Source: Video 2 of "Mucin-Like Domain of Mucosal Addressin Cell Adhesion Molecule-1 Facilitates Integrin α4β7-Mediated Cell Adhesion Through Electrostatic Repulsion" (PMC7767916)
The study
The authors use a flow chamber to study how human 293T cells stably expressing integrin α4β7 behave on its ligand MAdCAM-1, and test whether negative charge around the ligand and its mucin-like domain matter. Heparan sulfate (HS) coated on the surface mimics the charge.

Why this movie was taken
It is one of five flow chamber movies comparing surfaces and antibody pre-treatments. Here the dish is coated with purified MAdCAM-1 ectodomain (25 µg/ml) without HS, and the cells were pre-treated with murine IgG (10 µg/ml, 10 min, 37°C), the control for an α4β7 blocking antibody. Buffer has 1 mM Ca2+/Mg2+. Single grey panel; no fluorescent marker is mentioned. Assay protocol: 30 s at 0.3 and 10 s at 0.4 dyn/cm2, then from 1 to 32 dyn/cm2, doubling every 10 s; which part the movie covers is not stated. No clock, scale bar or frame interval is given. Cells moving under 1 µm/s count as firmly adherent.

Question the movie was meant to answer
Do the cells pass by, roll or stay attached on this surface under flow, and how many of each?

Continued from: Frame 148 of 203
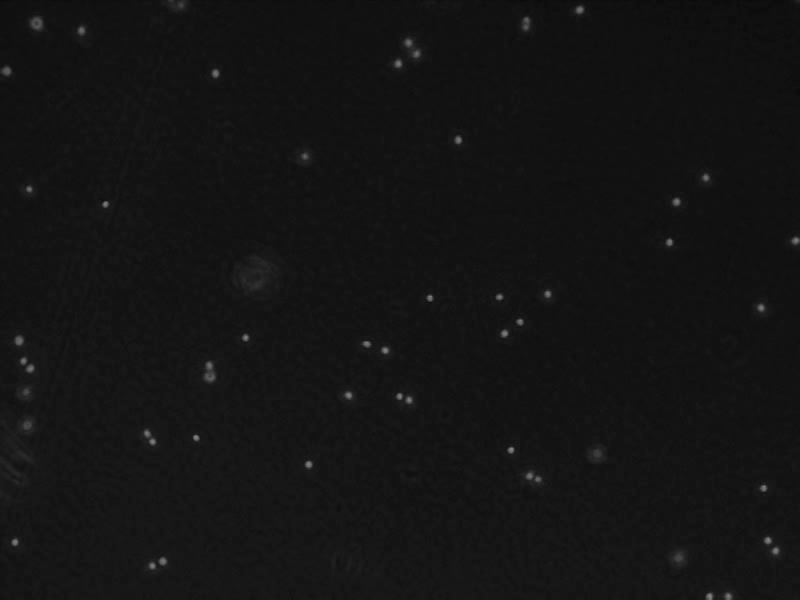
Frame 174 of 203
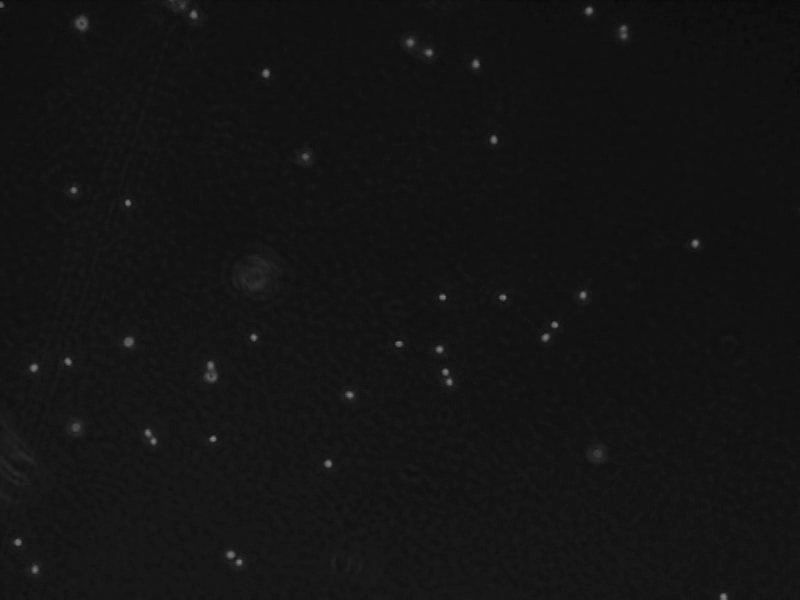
The stream now strips single cells from MAdCAM-1 and turns some firm adhesions into rolling. Up to frame 162 most cells barely shift from one frame to the next; at frame 163 about two-thirds jump forward together, and several long-held singles then roll two to four diameters. This lies on the 20-frame rhythm and probably marks the step to about 16 dyn/cm², where more force per bond would shorten bond lifetimes.

By frame 164 two large lone rollers and a pair at the upstream edge have vanished, so, unlike at frame 146, loss is not confined to grouped cells. A pair held still since about frame 72 lets go in stages: it lurches about two diameters, holds for about three frames, slides several more, and is gone at frame 170 after about eight diameters, together with a lone roller beside it. Probably new bonds stopped it once, then broke faster than rotation could bring others to the ligand.

Others stay bound while moving: another pair pivots and rolls partly sideways, and some cells roll about twelve diameters. A minority still hold within a diameter. With few arrivals, detachment and rolling out downstream cut the population from just over fifty to about forty.

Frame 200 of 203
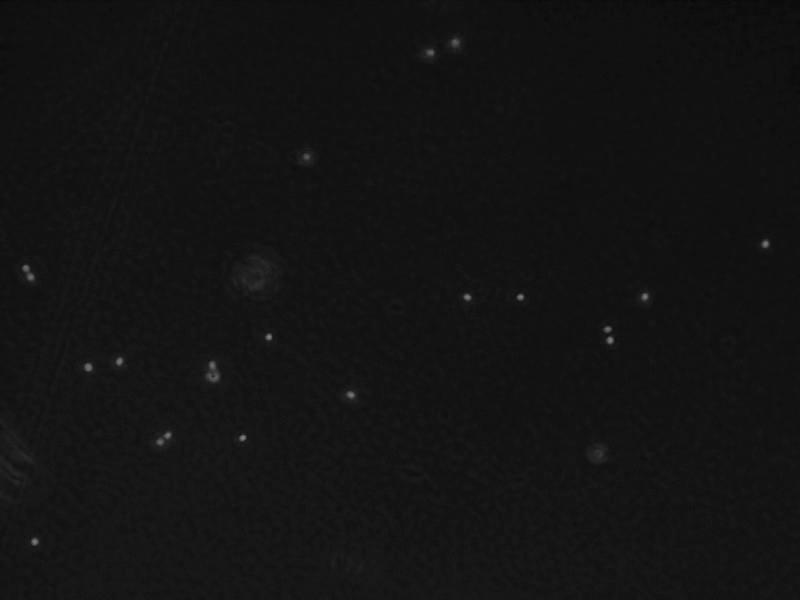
The α4β7–MAdCAM-1 bonds now fail in about half the remaining cells, as the stream cuts the population from about forty to about twenty-one. At frame 183, twenty frames after the last burst, about three-quarters of the held cells jump forward and four lone cells vanish within one frame interval. That fits the last step, probably to 32 dyn/cm². Losses then continue, mostly between frames 187 and 198, in what should be steady flow, so many bonds probably last only seconds under this load, although loss of coated ligand from the dish could also contribute.

Grouping offers little protection. A rolling pair joins a single at frame 183, two of the three are gone by 196 and the third by 200. Another roller catches up with a neighbour, and both then disappear, perhaps because of added drag.

The survivors mostly roll: some advance two to five diameters, others up to about seven. One cell swings past its almost fixed partner, so its bonds probably broke and re-formed downstream. Only a few bodies barely shift, probably those with the most or strongest bonds. One pair rolls in from upstream, but I see no fresh capture from the stream.

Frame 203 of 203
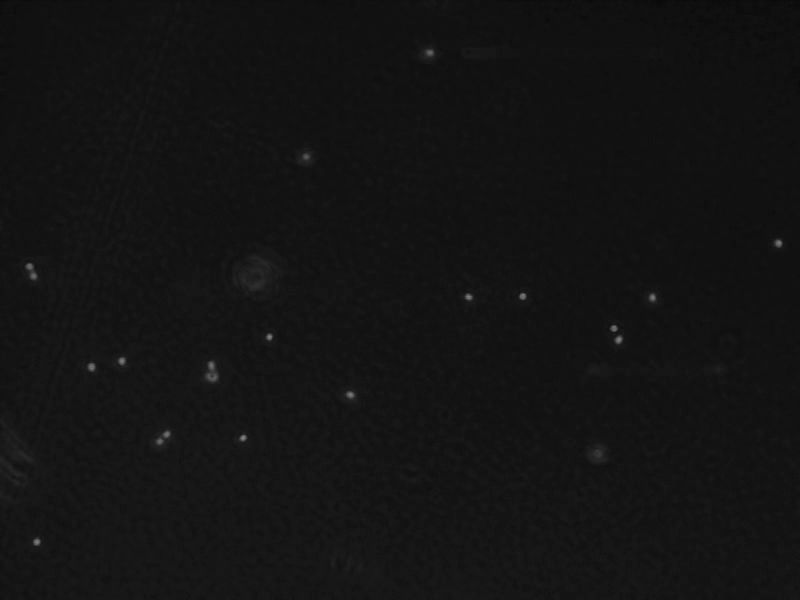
The α4β7–MAdCAM-1 bonds hold all but one of the remaining cells to the end. The lost cell is the downstream member of the uppermost pair: it creeps almost one diameter by frame 201 and is gone by 202, while its neighbour does not move. That order suggests its last bonds failed faster than new ones formed. A body briefly visible at the upstream edge in frame 201 also fails to stay.

About twenty-one remain, a little over a third of the peak. Most shift less than half a diameter, while the rollers farthest downstream advance about one to one and a half, and a pair there turns slightly as it moves. Between 202 and 203 all the rollers stop together. Passing cells, lately too fast to leave distinct streaks, reappear as faint streaks of limited length, like those around frames 103–116. The flow has therefore probably dropped as the last step ends, 20 frames after its onset at 183, so the rollers stop because drag falls rather than because their bonds strengthen; a short last interval is the alternative.

Over the whole movie, MAdCAM-1 supports capture, rolling and firm holding without heparan sulfate. Whether the charge strengthens this, and whether α4β7 is required, needs the companion movies.

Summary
Integrin α4β7 on 293T cells binds MAdCAM-1 on the dish. Each bond resists fluid drag, and its making and breaking sets whether a cell drifts, rolls or holds. Through frame 10 nearly every cell drifts past. By frame 23 about fifteen are caught, probably after settling toward the floor. Captured cells stop within about one frame interval, and the held group reaches about forty by frame 55 and a peak in the middle to high fifties near frame 84, with few new captures afterward. Held cells jump together at frames 83, 103, 123, 143, 163 and 183. This 20-frame rhythm fits the protocol's 10-s steps from 1 to 32 dyn/cm², though no readout confirms it; it implies about half a second per frame. If so, capture belongs mostly to 0.3–0.4 dyn/cm² and the movie spans the whole protocol. Stronger flow first turns holding into rolling. A pair is lost at frame 85 and more grouped cells at 125–131; single cells go in numbers from 163. About forty remain at 174 and about twenty-one at 203, when the flow itself has probably dropped.

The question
Cells do all three: nearly all pass at frames 3–10, while capture, slow rolling and near-stationary holding coexist from frame 23. No scale is given, but if each burst marks a 10-s step and a cell is about 13–15 µm across, 1 µm/s is roughly 0.7 diameter per step. On that rough scale, of the cells tracked through a whole step, 37 of 52 count as firm at the presumed 1 dyn/cm², 34 of 50 at 2, 27 of 46 at 4, 21 of 48 at 8, 11 of 35 at 16 and 5 of 18 at 32; the others roll. Losses during each step come on top: none to five detach within the field per step up to 16, about sixteen at 32. One stationary body, probably debris, is left out of these fractions. In the companion movie with α4β7-blocking antibody on the same surface, no cell was found to hold, so the holding here depends on α4β7. With heparan sulfate added, the held number peaks higher, at around seventy, but one movie of each kind cannot establish the size of that effect.

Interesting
First, cells go from drifting to caught with no intermediate speed seen (frames 23–29). Several bonds may form almost at once, perhaps from clustered or already active integrin. I am fairly sure of the gap, less of its cause. High-speed imaging at lower ligand densities would test it.

Second, each burst is strongest in its first frames and eases within seconds, even among cells that stay bound. Slipping may recruit new bonds, or force may lengthen existing ones, as reported for this pair at moderate force [PMC10670920]. The easing is clear at most steps, the cause unknown. Repeating one step at several ligand densities would help separate these.

Third, cells respond differently to the same flow: some hardly move to the end while others roll or detach. Integrin number or affinity may vary. Tracking cells sorted by α4β7 level, or labelled with an activation-reporting antibody, could separate these.

Fourth, held cells seem to help catch others (frames 55–71), yet grouped cells are the first seen to detach (85 and 125–131). Neighbours may slow arrivals but add drag later. I am moderately sure of the pattern; chance collisions could explain the captures. Comparing captures with randomized positions, and mixing in cells lacking α4β7, would test it.

